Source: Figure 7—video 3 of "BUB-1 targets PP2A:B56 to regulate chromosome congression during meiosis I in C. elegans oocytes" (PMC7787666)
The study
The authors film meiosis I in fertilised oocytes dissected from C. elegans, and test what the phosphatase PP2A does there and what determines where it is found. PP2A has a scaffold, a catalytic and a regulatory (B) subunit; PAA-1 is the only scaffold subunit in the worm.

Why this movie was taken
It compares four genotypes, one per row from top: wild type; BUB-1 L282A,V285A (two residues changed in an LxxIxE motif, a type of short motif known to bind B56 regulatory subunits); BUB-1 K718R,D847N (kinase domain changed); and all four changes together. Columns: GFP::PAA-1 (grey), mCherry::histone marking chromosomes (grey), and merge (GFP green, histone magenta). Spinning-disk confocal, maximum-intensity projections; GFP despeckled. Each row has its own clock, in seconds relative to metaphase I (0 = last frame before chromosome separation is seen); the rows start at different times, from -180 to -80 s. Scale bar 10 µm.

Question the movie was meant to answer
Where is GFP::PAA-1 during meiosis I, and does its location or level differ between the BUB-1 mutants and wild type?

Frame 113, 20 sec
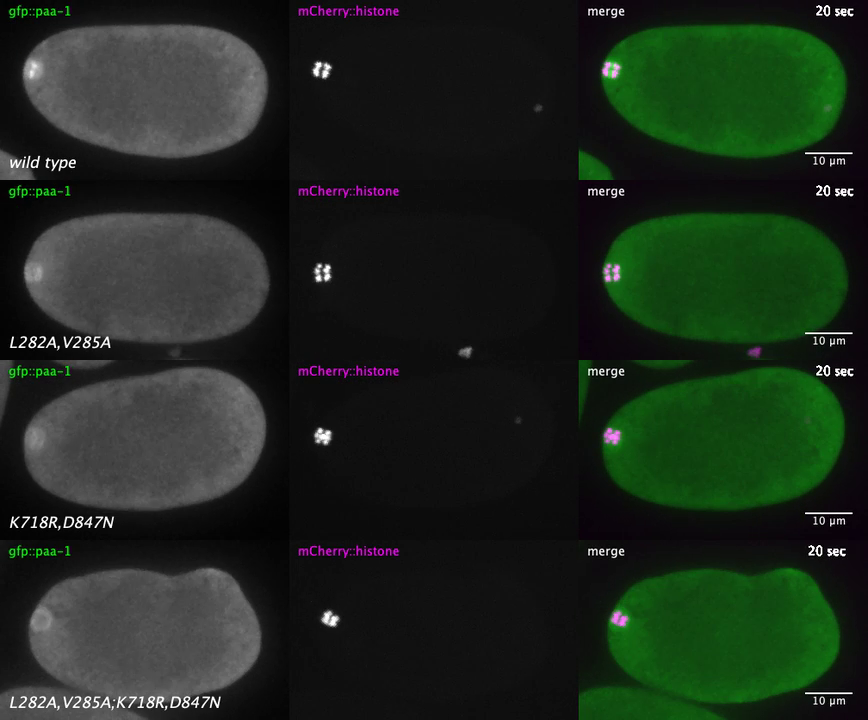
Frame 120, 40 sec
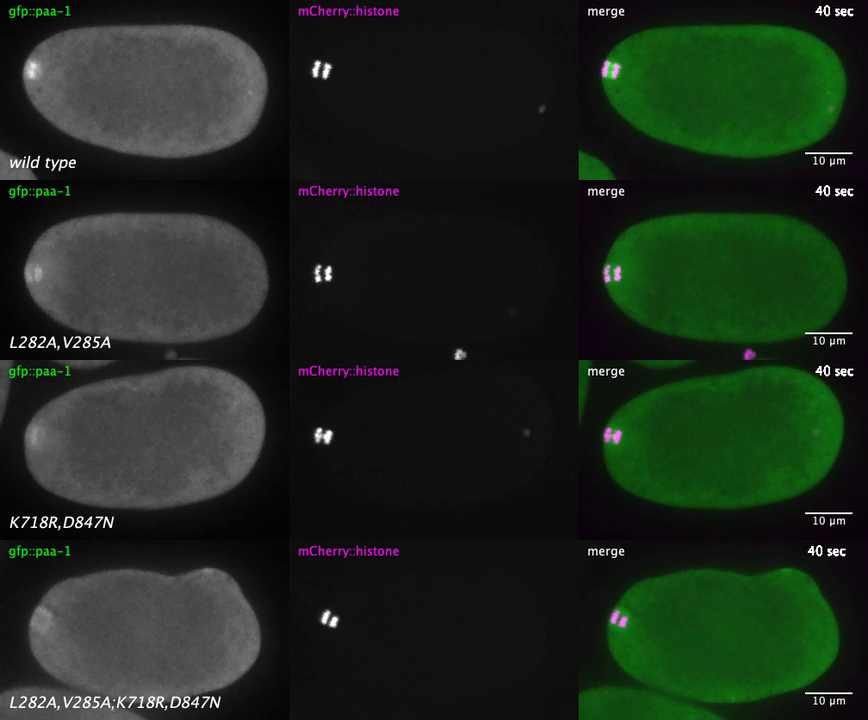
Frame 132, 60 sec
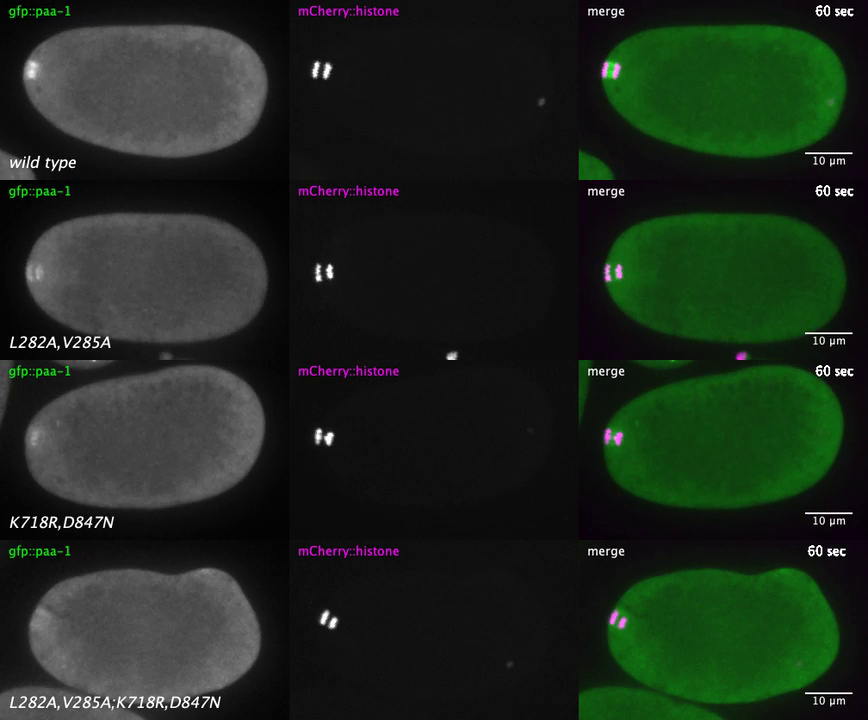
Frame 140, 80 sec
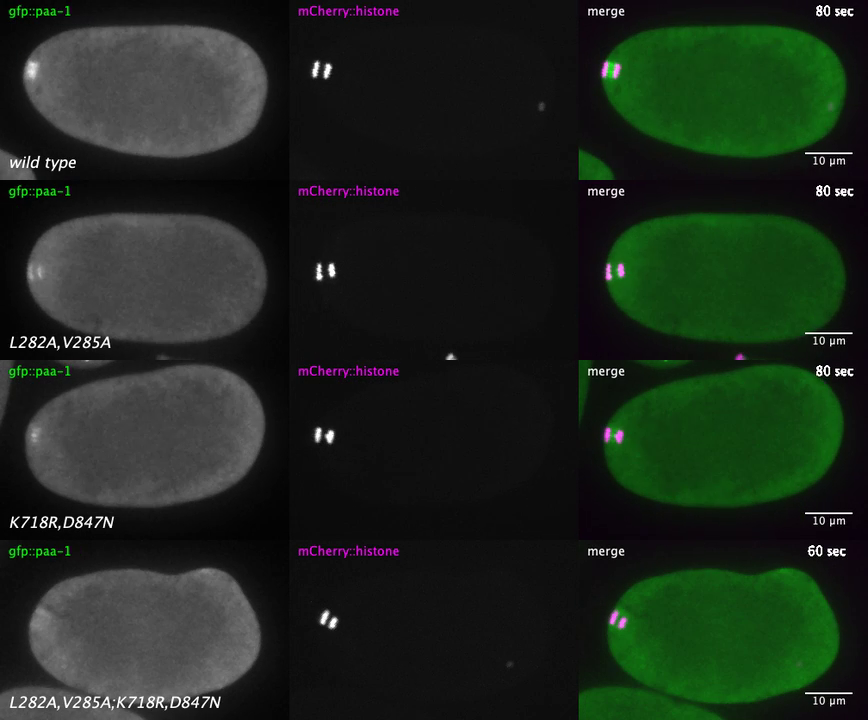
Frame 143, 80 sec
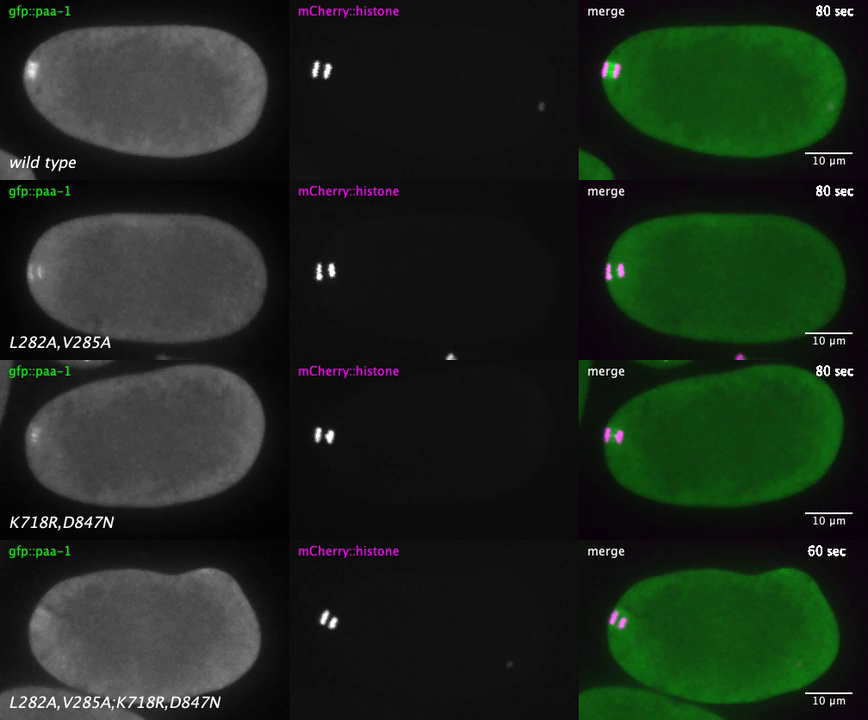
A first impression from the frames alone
The two single BUB-1 mutants keep different anaphase PP2A pools: paired stripes at the chromosomes versus central foci. Seen: from 40 s, motif-mutant PAA-1 forms two stripes on, then just inside, its chromosome sets with weak signal midway, whereas kinase-domain-mutant PAA-1 is dim but central, sharpening into small foci by 60-80 s. The wild type fills the gap strongly and the combined mutant has only haze. Inference: the mutations do not simply lower one pool by different amounts. The motif may be needed mainly to hold PP2A between homologues, and the kinase domain to raise the overall amount or to support a chromosome-proximal pool. Only one oocyte per genotype is shown.

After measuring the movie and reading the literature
Two BUB-1 mutations leave different anaphase phosphatase patterns
In dividing worm eggs, one BUB-1 mutation leaves the phosphatase PP2A as two stripes beside the separating chromosomes and another leaves a dimmer signal between them; the source paper already plots this.

Limits first: the movie has one oocyte per genotype and three time points in the stated frames; mutant BUB-1 level and position were not testable; and one test came out against half of the reader's inference.

The pattern itself is real. In anaphase I, wild-type PP2A scaffold (GFP::PAA-1) fills the gap between separating homologues, with one central peak (midzone/chromosome 1.29-1.57). The motif mutant has two peaks and a central dip (0.92-0.97). The kinase-domain mutant is dimmer with one central peak (1.08-1.38). The quadruple mutant is flat. Line width does not change this. The 'foci' are bumps across the midzone, as wild type also has.

Other movies agree, with a caveat. Stripes occur in 3 of 3 further movies of the motif mutant, but in one (PPTR-2, fig4-v2) wild type also becomes two-striped late, and the paper's wild-type PPTR-2 does so at 200-260 s. Stripes are therefore probably the ordinary chromosomal pool seen without its midzone partner (inference). Kinase-domain mutants are central in 2 of 2 movies. S283A shows no clear stripes.

Are the two mutants different in kind? A scaled wild-type profile plus haze cannot reproduce the motif mutant (R2 0.00-0.04) but does reproduce the kinase-domain mutant (0.89-0.91). So the motif mutation changes where PP2A is, while for PAA-1 the kinase-domain mutation may simply lower it. The reader allowed either 'overall amount' or 'a chromosome-proximal pool'; PAA-1 here does not choose. The case for a lost chromosomal pool comes from PPTR-2: one oocyte measured, plus the paper's Fig. 7B,C.

Best explanation, the authors' own: the LxxIxE motif holds B56 in the midzone, with Mad1 still there and so BUB-1 still working; the kinase domain is needed for chromosome-associated PPTR-2. The first half is strong, the second moderate. K718R,D847N destabilises the domain, so kinase activity is not implicated.

None of it is new. Figure 7D shows these oocytes and Figure 7E plots two peaks, one peak and a flat line. Figure 7B,C do the same for PPTR-2, and text and Discussion describe motif-dependent midzone and kinase-domain-dependent chromosomal pools. The only omission is a sentence comparing PAA-1 in the two single mutants. Later papers opened concern other BUB-1 cargoes. Viability and brood size are near normal in all mutants. The reader recovered, from still frames, a result the authors had already drawn.

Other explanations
(1) Dose only. Motif mutant: against (R2 0.00-0.04 in the PAA-1 oocyte). Kinase-domain mutant: NOT excluded, about 35%, and sufficient for its PAA-1 profile.
(2) Stage: two stripes can be a late wild-type state of PPTR-2. Fig4-v2 wild type dips to midzone/flank 0.79-0.87 at frames 160-180 (images) and the paper's wild-type PPTR-2 is double-peaked at 200-260 s. So stripes may be the ordinary chromosomal pool unmasked early, which agrees with the motif reading. PAA-1 in the 3 wild-type oocytes never dipped below 0.99. Stage alone about 5%, as spacing was matched.
(3) Spindle tilt: about 5%; in-plane tilt is small, out-of-plane tilt cannot be measured in projections.
(4) Unstable or misplaced K718R,D847N BUB-1: open, about 25%, overlapping (1). Paper Fig. 7-supp 1 shows PPTR-1 at roughly 0.65-0.8 of control before anaphase, though the text says 'largely unaltered'.
(5) mCherry bleed-through: adding histone to the fit lifts motif-mutant PAA-1 R2 only to 0.21-0.37, so it is not sufficient, but PPTR-2 frame 65 reaches 0.73, which true chromosome binding would also give. Stripes are absent in the quadruple mutant.

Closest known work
PMC7787666 (source, opened): the same oocytes, profiles and two-pool explanation; nothing is left as new except that PAA-1 in the kinase-domain mutant also fits a dimmer wild type.
PMC10005782 (opened by keyword): the BUB-1 kinase domain, but not its activity, recruits HCP-1 and CLS-2 to oocyte kinetochores and rings; different cargo.
PMC10156168 (opened by keyword): PLK-1 recruitment by BUB-1 and CENP-C; no PAA-1 in these mutants in the passages read.
PMC6679583 (opened by keyword): BUB-1 and CLS-2 in the central spindle under SUMO control; no such comparison in the passages read.
PMC10155811, PMC10577578 (search only): human BUB modules.

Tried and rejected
Rejected: my earlier statement that dose is excluded for both mutants; it fails for the kinase-domain mutant.
Measurements against the reading: fig4-v2 wild-type PPTR-2 also dips late (0.79-0.87); motif-mutant PPTR-2 in fig7-v2 reaches midzone/chromosome 1.16 at frame 105, and motif-mutant PAA-1 in fig4-v3 reaches 1.07 at frame 110 (both still dip against the flanks, 0.92 and 0.90); S283A gives no stripes (1.22-1.33).
Unreliable: the automatic axis before separation and where chromosomes overlap (t = 0; early fig4-v2; fig4-v2 wild type frames 150-165, where it is off the normal of the sets). Checks failed on an import.
Cannot be run here: more oocytes, BUB-1 levels, out-of-plane tilt.

